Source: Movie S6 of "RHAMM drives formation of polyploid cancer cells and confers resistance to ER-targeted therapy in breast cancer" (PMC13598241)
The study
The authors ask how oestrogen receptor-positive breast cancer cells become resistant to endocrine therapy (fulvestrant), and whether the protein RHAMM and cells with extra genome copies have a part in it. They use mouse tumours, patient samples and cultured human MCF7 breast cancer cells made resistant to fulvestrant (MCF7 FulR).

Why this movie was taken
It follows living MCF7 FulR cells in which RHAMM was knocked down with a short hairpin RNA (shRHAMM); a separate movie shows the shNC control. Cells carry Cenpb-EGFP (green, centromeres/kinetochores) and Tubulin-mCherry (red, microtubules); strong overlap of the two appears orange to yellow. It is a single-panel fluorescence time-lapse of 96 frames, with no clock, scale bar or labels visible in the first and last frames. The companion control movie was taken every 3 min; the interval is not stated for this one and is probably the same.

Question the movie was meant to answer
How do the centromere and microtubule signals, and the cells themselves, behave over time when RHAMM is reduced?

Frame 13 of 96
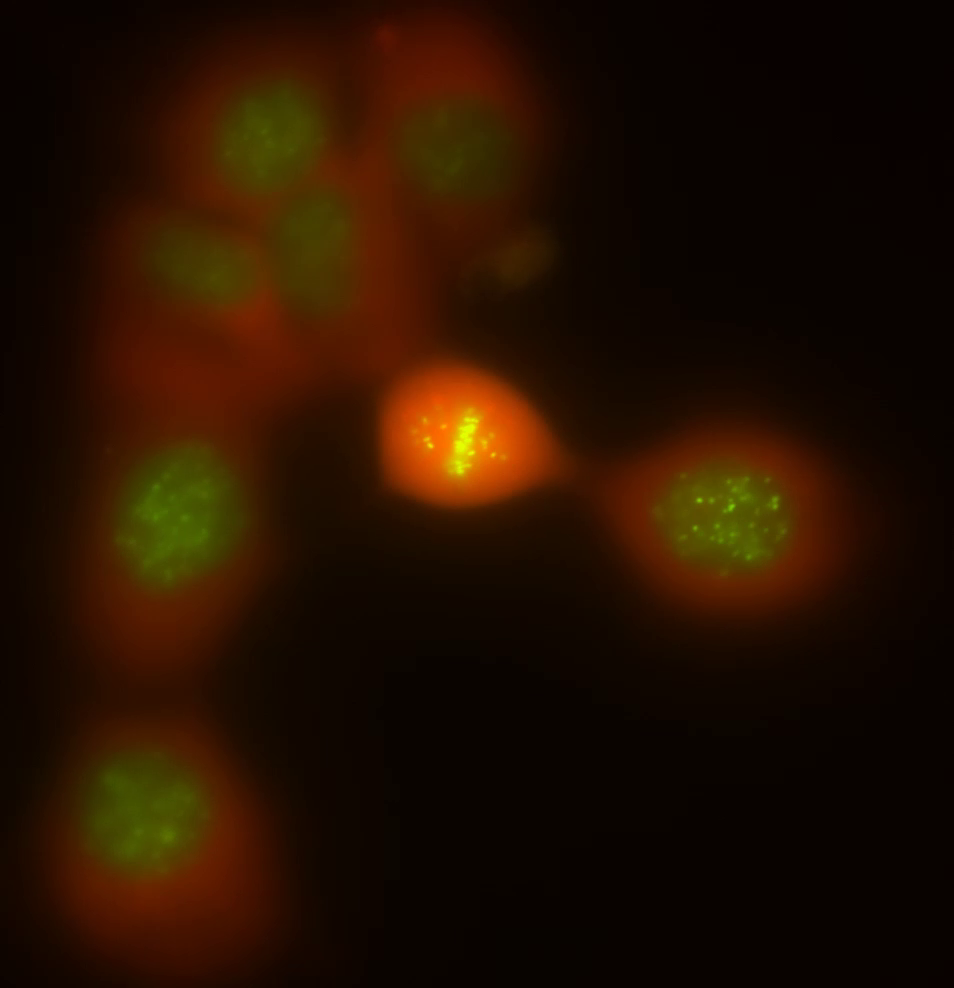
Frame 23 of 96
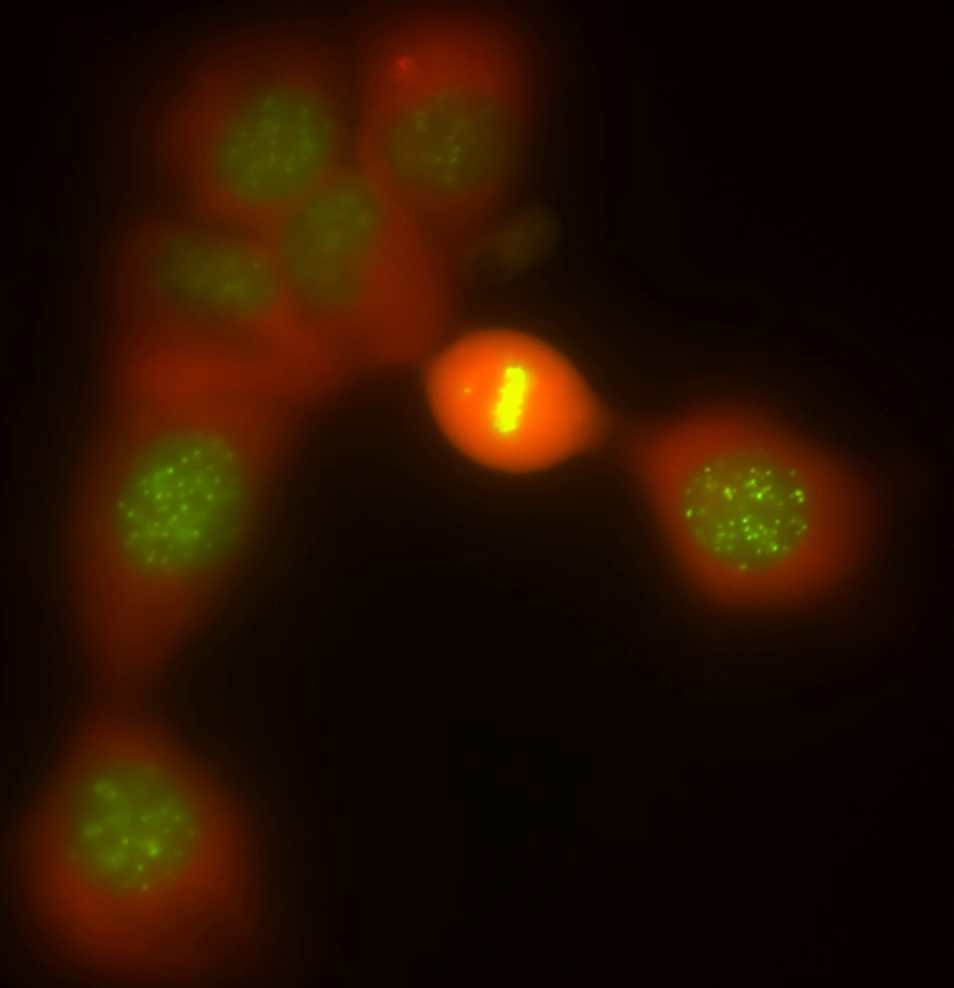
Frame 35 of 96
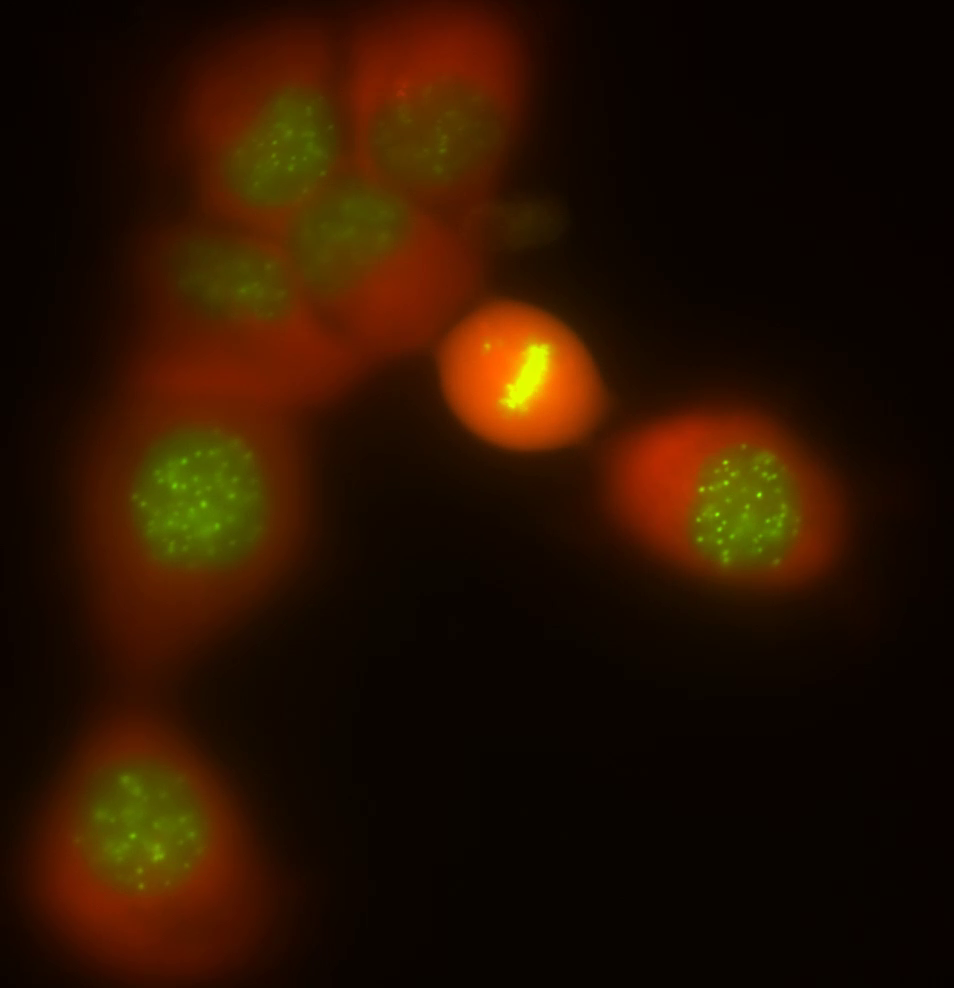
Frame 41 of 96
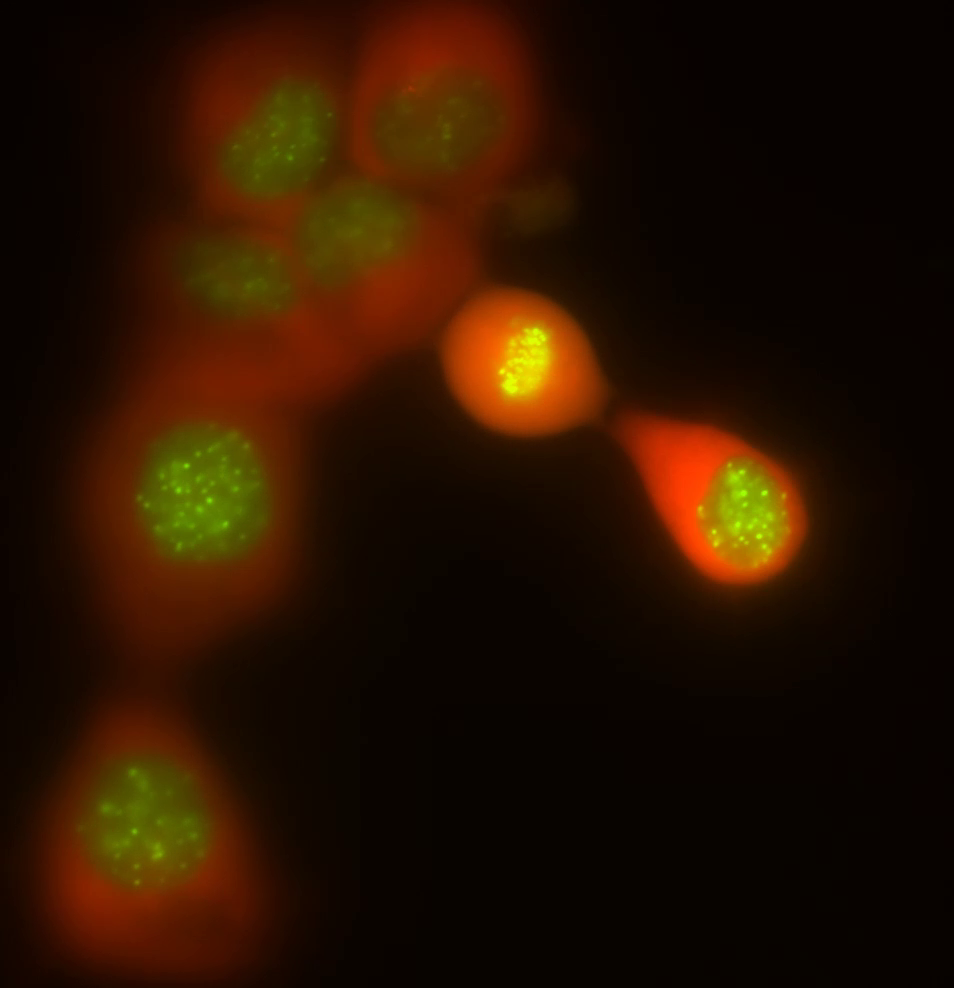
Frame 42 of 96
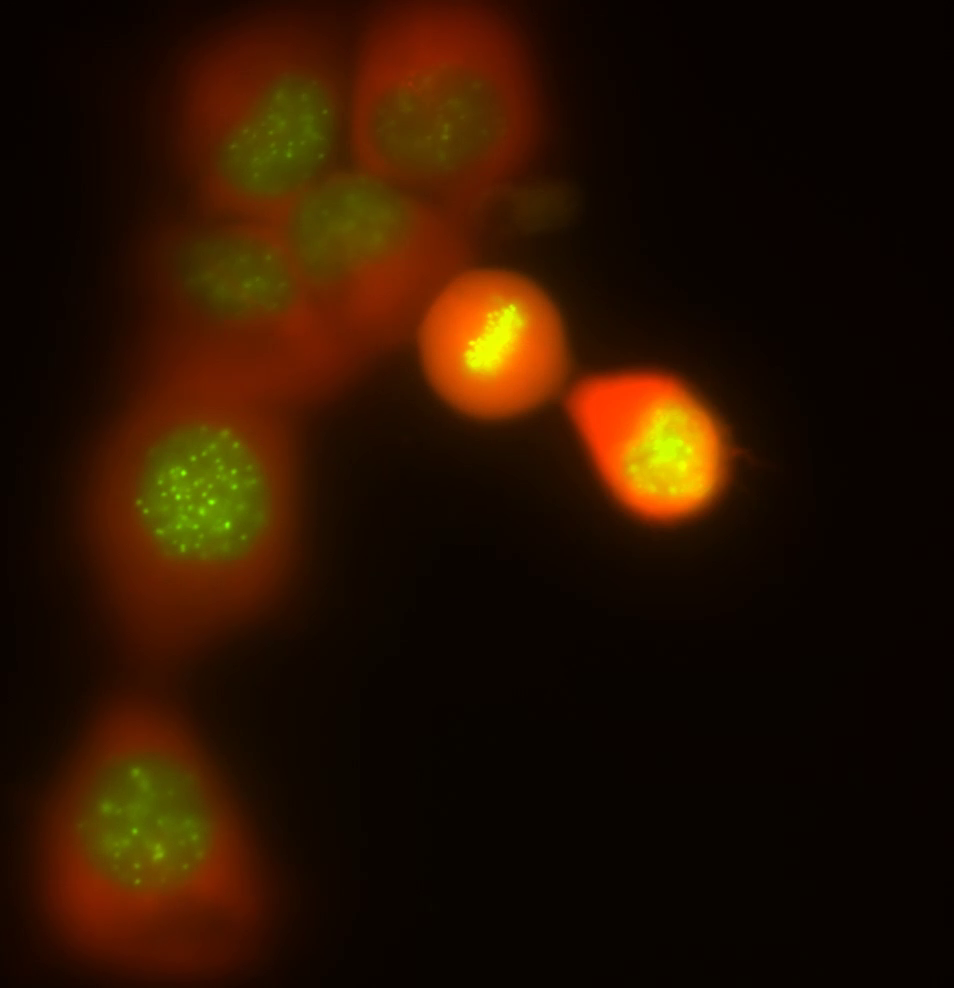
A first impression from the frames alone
Kinetochores are sharply resolved but no tubulin spindle can be seen. The frames show single centromeres and a crisp plate in the central cell, so this plane is in focus. Yet the Tubulin-mCherry signal fills the cell almost evenly, with no distinct half-spindles or poles. In many mitotic cells labelled tubulin makes the spindle clearly brighter than the cytoplasm. Inference: either tagged tubulin is mostly unpolymerised or saturated in display, or spindle microtubule mass is low. The second would matter because RHAMM works with TPX2 at spindle poles. Bipolarity in this movie is therefore inferred from centromere positions, not from a spindle.

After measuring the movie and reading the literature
Missing spindle reflects clipped, low-contrast tubulin display
In one dividing cell with reduced RHAMM, the spindle that looks missing appears as two faint bright halves when the washed-out red channel is rescaled, but the movie cannot say whether the spindle is normal or weak because no comparable control cell can be measured.

A dividing cell builds two half-spindles of microtubules that meet at the chromosome plate. The first reader saw sharp centromeres but even tubulin, and asked whether RHAMM loss had thinned the spindle. The decisive test, knockdown against a matched control metaphase, cannot be run: in Movie S5 the two rounded control cells are clipped in red over a median 99% and 96% of their area. So whether the spindle is normal or weak is untested.

What can be seen is this. The merged display does look flat, and the centromeres are crisp. But the red channel of the central cell is not flat. Stretching its top quarter shows two bright lobes flanking a dark bar at the plate. Both lobes beat the plate by at least five grey levels in 40 of 48 frames, and in 8 of the 10 frames with almost no clipping. In the other two knockdown cells in mitosis, one shows lobes only in frames 66-72 before it saturates, and the third shows none in 47 frames because it is about 96% clipped. The literal claim that no half-spindles are distinct is therefore too strong for one cell, brief for a second and unreadable for a third.

Do those lobes consist of microtubules? The evidence is mixed. A round cell is brighter in its middle and chromosomes displace soluble tubulin. Against a cell-thickness fit the plate is 4-9% too dark but the lobes are between 3% above and 8% below expectation. Ratio maps against green show no lobes, and no poles, fibres or midbody are resolved. In favour, the single anaphase gives a red peak between the parting centromeres in frames 58-59 (254 and 253, against about 223-241 on the outer side of the left mass), where midzone microtubules belong. That the tagged tubulin enters microtubules is an inference from this one event.

The likeliest account (about 0.75) is a clipped, hazy display of a reporter with a large soluble pool, hiding a working spindle. Poor tubulin incorporation is the main rival (0.18). Reduced spindle mass through TPX2 is conceivable, since HMMR and TPX2 cooperate in microtubule assembly, but has no support here (0.07).

The paper's legend asserts precise bipolar spindle formation. In this movie bipolarity rests on centromere positions plus faint lobes. Fig. 3H, which shows the experiment, was not available; supplement pages 2-6 do not show it. Movies S3 and S4 carry no tubulin signal. Raw images, or fixed tubulin and gamma-tubulin staining in both lines, would settle it.

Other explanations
(1) Tagged tubulin incorporates poorly, so metaphase lobes are mostly chromosome exclusion and cell thickness: about 0.18. For: a check fit, a check ratio maps. Against: midzone peak in 1 of 1 anaphases, left-lobe excess in f11-13, foci in second cell f67-71. (2) RHAMM loss lowers spindle microtubule mass via TPX2: about 0.07. For: weak lobe contrast; HMMR-TPX2 link. Against: no measured deficit, control equally featureless, midzone present; not tested. (3) Poles out of focus: possible contributor; only the plate is shown to be in focus. (4) Green bleed into red cannot create the lobes, since red dips at the green plate.

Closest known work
Nearest opened: PMC12803952 (passages): HMMR-null U2OS cells, fixed confocal, alpha-tubulin stain used to define the spindle area and a spindle alignment defect reported; same protein lost, but different cells, method and question. PMC7226759 (opened, passages): review stating HMMR-TPX2 matters for Ran-dependent microtubule assembly near chromosomes; same mechanism as the first reader invoked, not measured here. PMC13598241 (opened): same movie, asserts a bipolar spindle. PMC7072206 (opened; nothing on HMMR found). PMC11192530 (title/abstract only). Left as new: nothing biological, only a caution about how the movie is displayed.

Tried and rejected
Control ratio: impossible, clipped. Red/green ratio maps: showed no lobes, but centromere haze in green dominates. Axial versus plate-direction sectors: axial brighter in 35 of 48 frames, plate darker than axial in 31 of 48; frames after about 43 are invalid because the neighbouring cell enters, and cell elongation confounds the rest. Thickness fit: goes against a lobe excess, but residuals of 5-10 grey levels equal the effect and display gamma is unknown. Midbody f61-70: none seen.

